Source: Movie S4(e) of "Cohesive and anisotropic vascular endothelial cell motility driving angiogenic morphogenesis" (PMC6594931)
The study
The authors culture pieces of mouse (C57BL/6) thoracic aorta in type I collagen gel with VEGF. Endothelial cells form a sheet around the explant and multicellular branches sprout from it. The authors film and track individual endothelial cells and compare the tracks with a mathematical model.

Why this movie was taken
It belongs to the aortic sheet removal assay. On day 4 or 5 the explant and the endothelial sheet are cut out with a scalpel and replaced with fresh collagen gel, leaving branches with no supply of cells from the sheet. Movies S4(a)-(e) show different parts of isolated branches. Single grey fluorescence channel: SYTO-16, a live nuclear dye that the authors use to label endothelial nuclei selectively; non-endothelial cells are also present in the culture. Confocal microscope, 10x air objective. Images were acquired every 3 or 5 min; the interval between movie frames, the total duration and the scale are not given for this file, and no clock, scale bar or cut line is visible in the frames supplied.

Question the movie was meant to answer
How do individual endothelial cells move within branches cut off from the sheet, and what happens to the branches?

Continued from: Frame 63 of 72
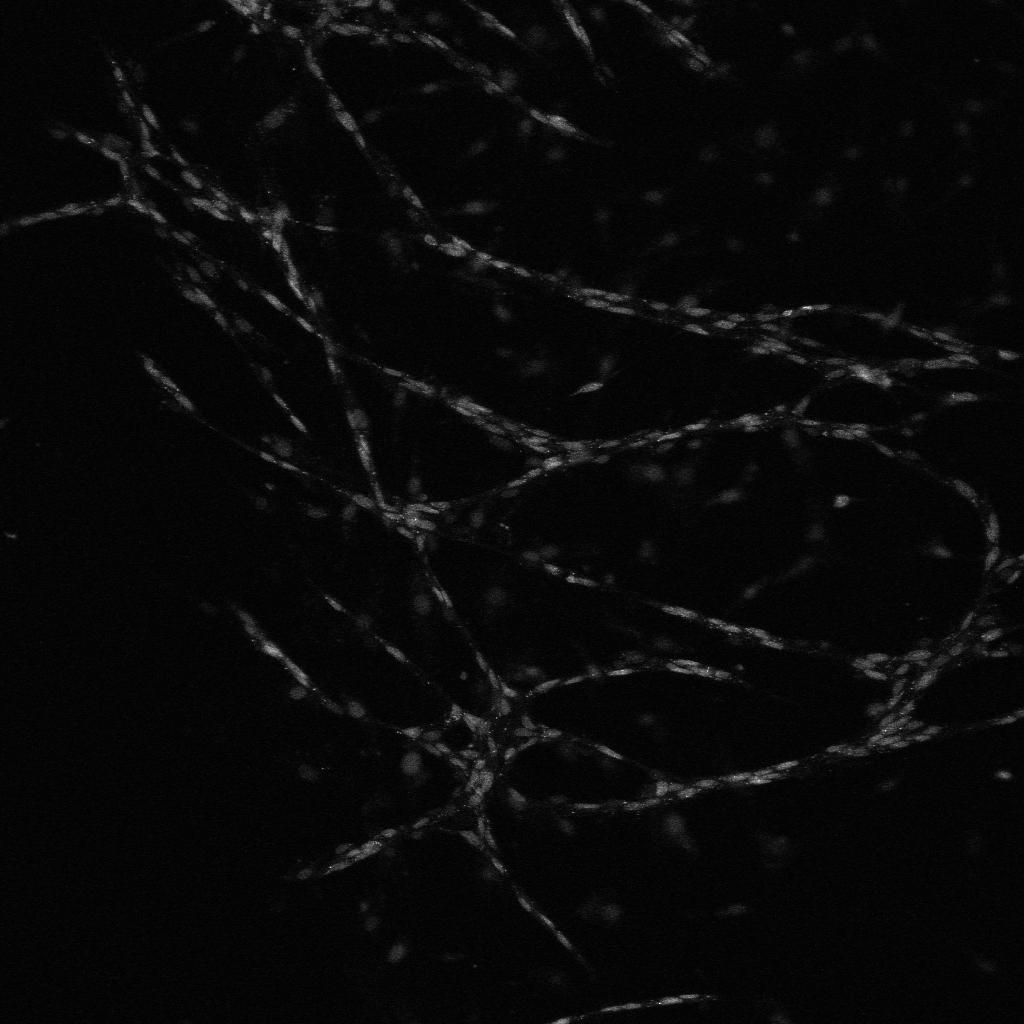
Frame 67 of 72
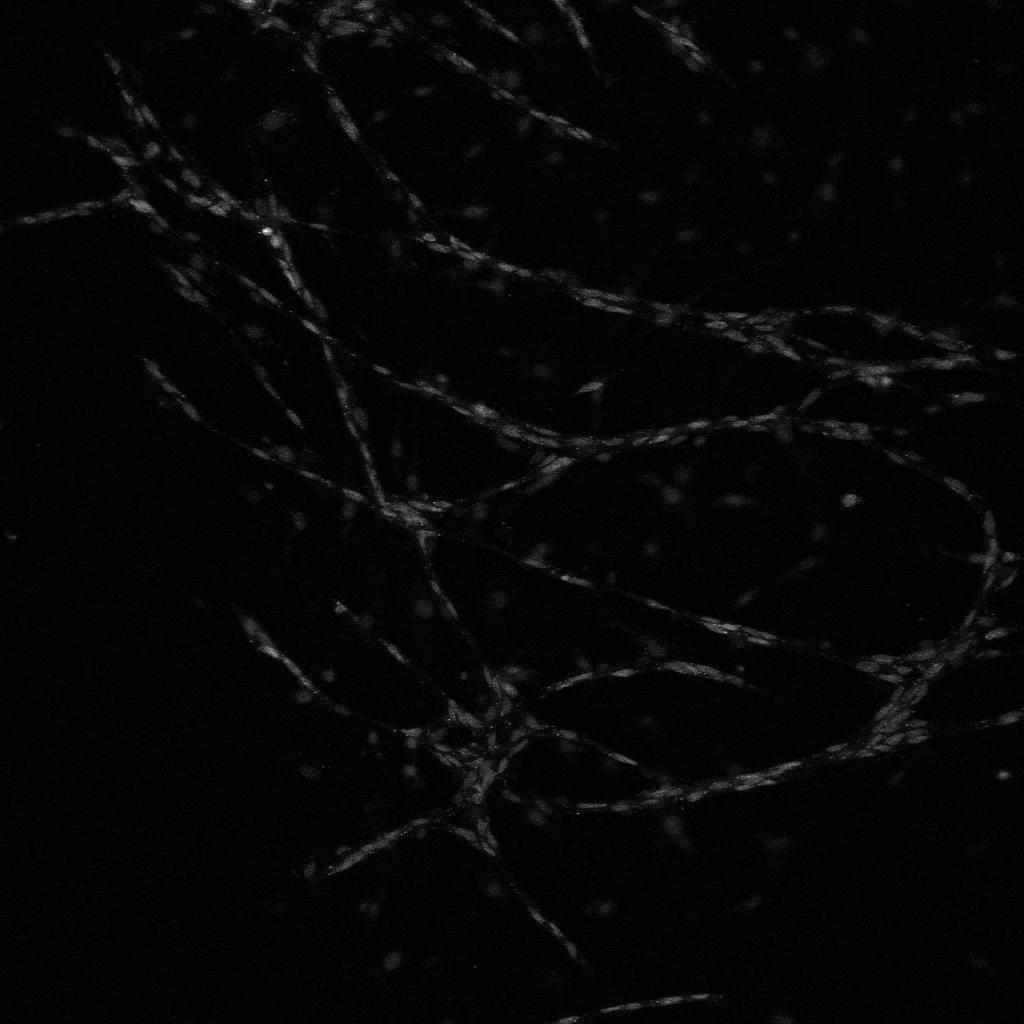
Cell division now adds nuclei around the isolated branches, but probably not endothelial ones. Beside the lower junction's left branch, a round nucleus condenses into a bright bar and splits; its daughters end on opposite sides of the branch, about three nuclear lengths apart. Just left of the lower junction, a second rounded nucleus forms a bright bar, like a metaphase plate, then two parallel bars, as in anaphase, and then two smaller, dimmer daughters as chromatin presumably decondenses. At the edge of the upper network, a compact bright nucleus probably divides too, one small round daughter leaving the branch. The two clear dividers lie beside the file of endothelial nuclei, and their daughters part fast. Pericyte daughters separate in opposite directions in aortic rings, where endothelial division on sprouts is rare [PMC6770602]; SYTO-16 cannot identify these cells. Another compact bright nucleus in the upper network stays undivided, so mitosis and death both remain possible there.

Migration still opens gaps: the lowest branch's tip nuclei advance while the nucleus behind them returns to the base, lengthening the empty stretch between. Along the right-hand branch, the nucleus nearest the central junction and one beyond the mid-branch gap both shift back toward it. The left branch's tip cells spread inward.

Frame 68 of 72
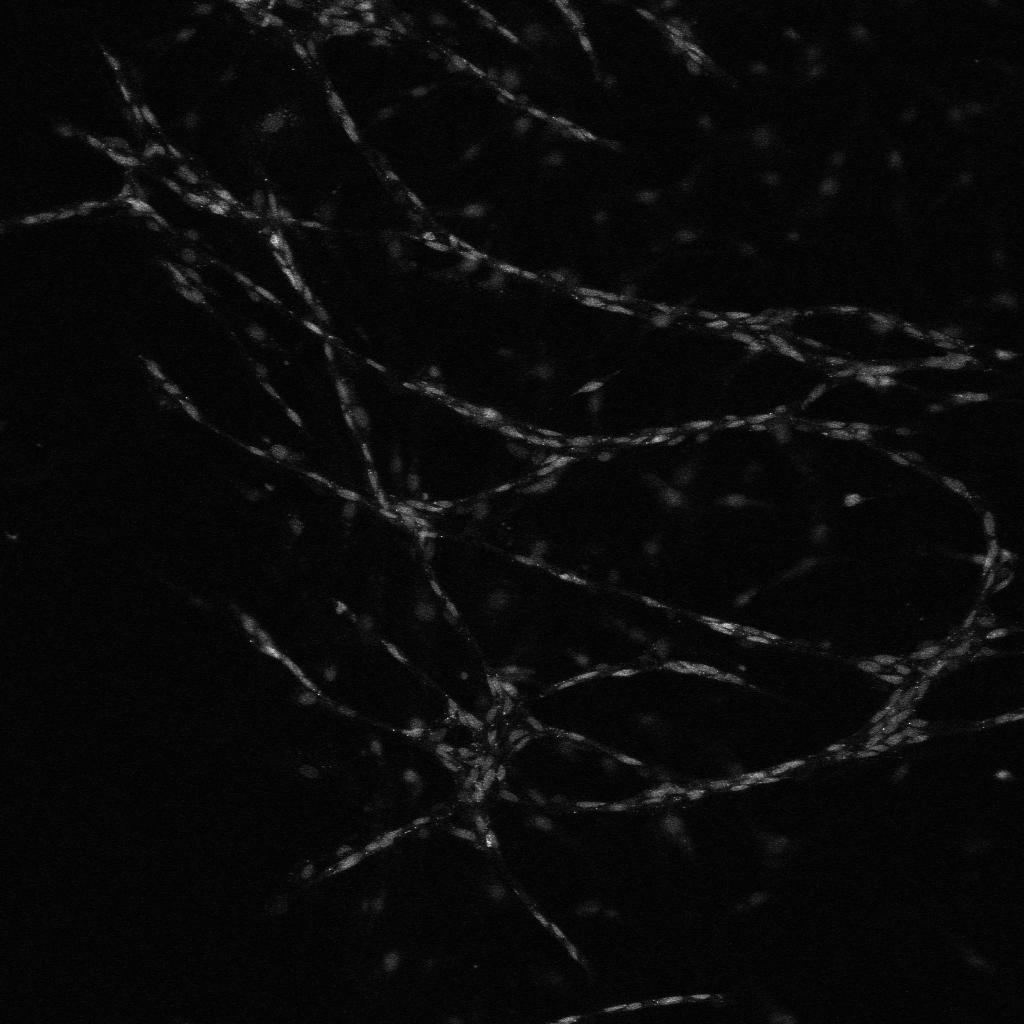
The endothelial cells change little over this short interval, continuing a slow return toward the central junction. Nuclei at the near end of the right-hand branch edge back toward the junction, while one at the junction's margin now lies across it, pointing into that branch, so the sparse start narrows slightly from both sides. The foremost nucleus of the link up to the junction's right also edges toward it, consistent with cells choosing direction individually rather than being pushed from behind.

The compact bright nucleus in the upper network disappears abruptly, leaving faint specks where it sat, while the ordinary nucleus beside it is unchanged. It had condensed without moving and left no visible daughters, so it probably died and its chromatin dispersed, although defocus is possible. At the base of the lowest branch, a nucleus turns clumped and bright, perhaps condensing before death too.

Daughters of the recent divisions keep moving apart while most branch nuclei hardly shift, consistent with a different cell type. Nuclei brighten across the whole field, which is more likely imaging than a cellular response.

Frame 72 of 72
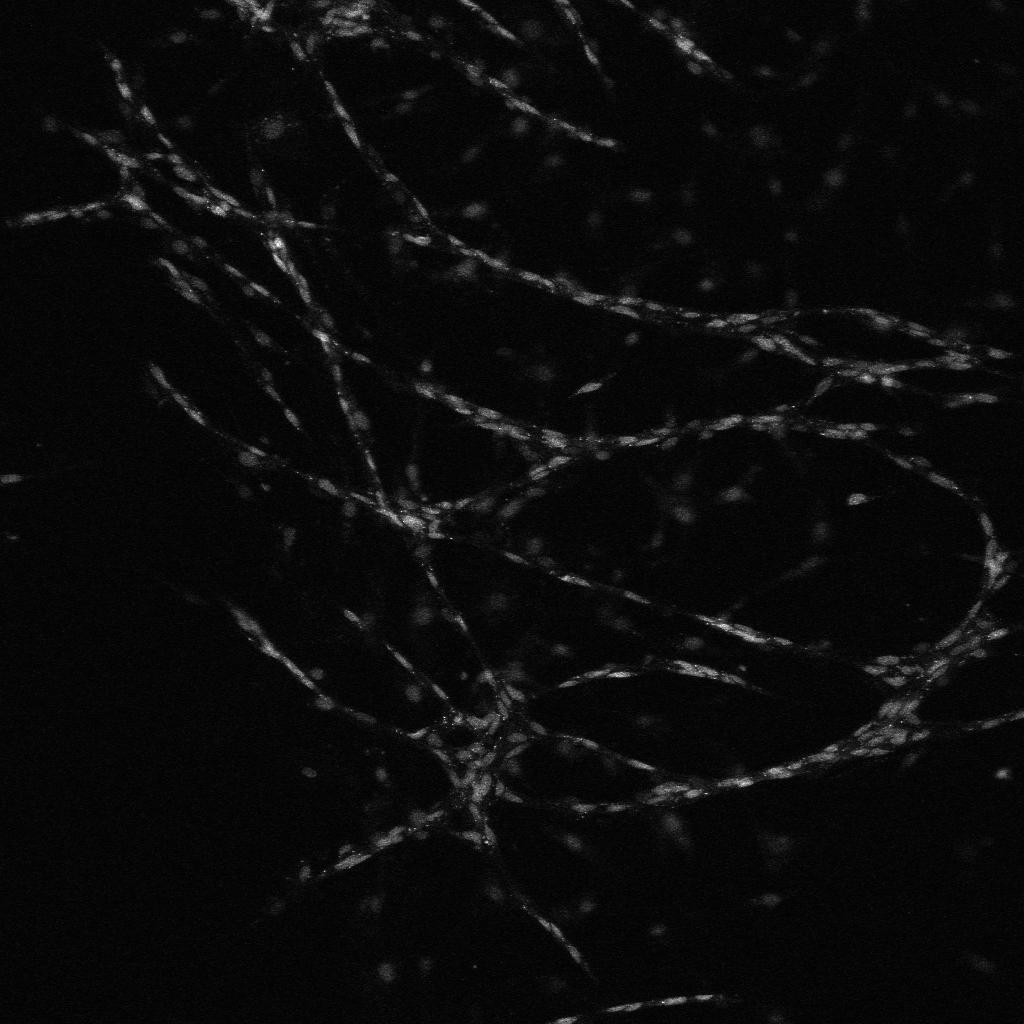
The isolated endothelial cells are still trading places at the end of the movie, with neighbouring branches making opposite choices. In the lower junction's short upper-left branch, both leading nuclei draw back while a junction nucleus moves out toward them, so the link refills from both ends. The branch just below it does the reverse: its tip nuclei edge outward behind a faint process, probably still pulling on collagen. Along the right-hand branch, the nearest nucleus moves a little farther toward the central junction and one beyond the mid-branch gap follows the same way, while the nucleus between them holds still, so they are not moving as a train. The far-left leader also eases back slightly.

At the base of the lowest branch, the clumped nucleus becomes a bright ring and then fragments, while nuclei around it stay intact. It is probably an apoptotic cell within the branch, and its loss would thin a link that has few cells to spare.

Taken together, the cells keep migrating both ways without the sheet, probably guided by individual polarity, junctional contacts and existing matrix tracks. Most of the network persists, but local supply leaves gaps that open, close and shift. No further division is clear; the recent daughters keep separating beside the branches.

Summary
Endothelial cells in these cut-off branches migrate individually along shared strands, probably adhering to neighbours, guided by existing matrix tracks and pulling on collagen. SYTO-16 shows only their nuclei. The movie gives no elapsed time, so times are frame numbers.

From frame 4, some leading cells advance while cells behind thin out. By frame 14, cells enter one strand from both ends; around frames 18–27 opposing cells meet head-on and probably pass. At frames 14–18 the rearmost cell of the right-hand branch turns back, and it reaches the central junction by about frame 30. Over frames 44–60 more cells drain from that branch into the junction while others leave it down the strand below. The far-left leader is far ahead of its start by frame 60, then eases back slightly. The far-left branches swap connections around frame 47. On the right, two ends separated by a gap in frame 1 are bridged by a faint strand by about frame 32 and by a row of nuclei by about frame 52.

A bright chromatin body disappears by frame 63. Nuclei beside the branches divide at about frame 28 and again over frames 64–67. A nucleus in the lowest branch fragments over frames 68–72. At frame 72 most of the network persists, with several segments thinner and the lower junction still crowded around a small opening present since about frame 7.

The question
The movie answers the question partly. Endothelial cells keep moving without the sheet, in both directions and not in step (frames 4, 14, 18, 54, 72). Reversal is not peculiar to cut branches: the paper's Movie S2 tracks a U-turn cell in an elongating branch. Branches can still advance, as the far-left leader shows in frames 14–60, so continuous supply from the sheet is not required over this period. Supply is local, however: links thin and gaps shift. The upper cross-link thins by frame 18, refills by 27, loses its middle nuclei by 37 and has not recovered by frame 72. The lowest branch's tip cells end well separated from its base. This movie alone does not provide real-time speeds, matched uncut controls, cut positions or cytoplasm, so true breakage and any slowing caused by isolation remain unmeasured.

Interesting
1. Two branch ends on the right join (frames 1, 18, 34, 42, 52), and the curved link remains at frame 72. After nuclei meet, at least one from the upper arm appears to travel through the bend into the other arm, so anastomosis may continue without sheet supply. I am fairly confident that cells share one path, less so that they fused into one vessel, because depth overlap is possible. VE-cadherin imaging in z-stacks, with a lumen marker, would test this.

2. Nuclei divide beside the lower junction (frames 28, 64 and 65–66). I am confident of these divisions. The mothers are rounded and off the branch axis, and their daughters part faster than branch nuclei travel, so they are probably not endothelial and may not replace lost supply. In aortic rings, pericyte daughters migrate in opposite directions and endothelial division on sprouts is rare [PMC6770602]. EdU with ERG and NG2 staining, and tracking under a proliferation block, would test it.

3. Chromatin condenses and vanishes at several sites: the bright body (gone by frame 63), a nucleus in the upper network (gone by 68) and one in the lowest branch (fragmenting at 68–72). These are probably deaths, the first perhaps digested by a phagocyte; I am moderately sure of death and unsure of engulfment. Whether isolation raises death needs uncut controls. A live caspase reporter or annexin V, combined with a macrophage reporter, would distinguish these.

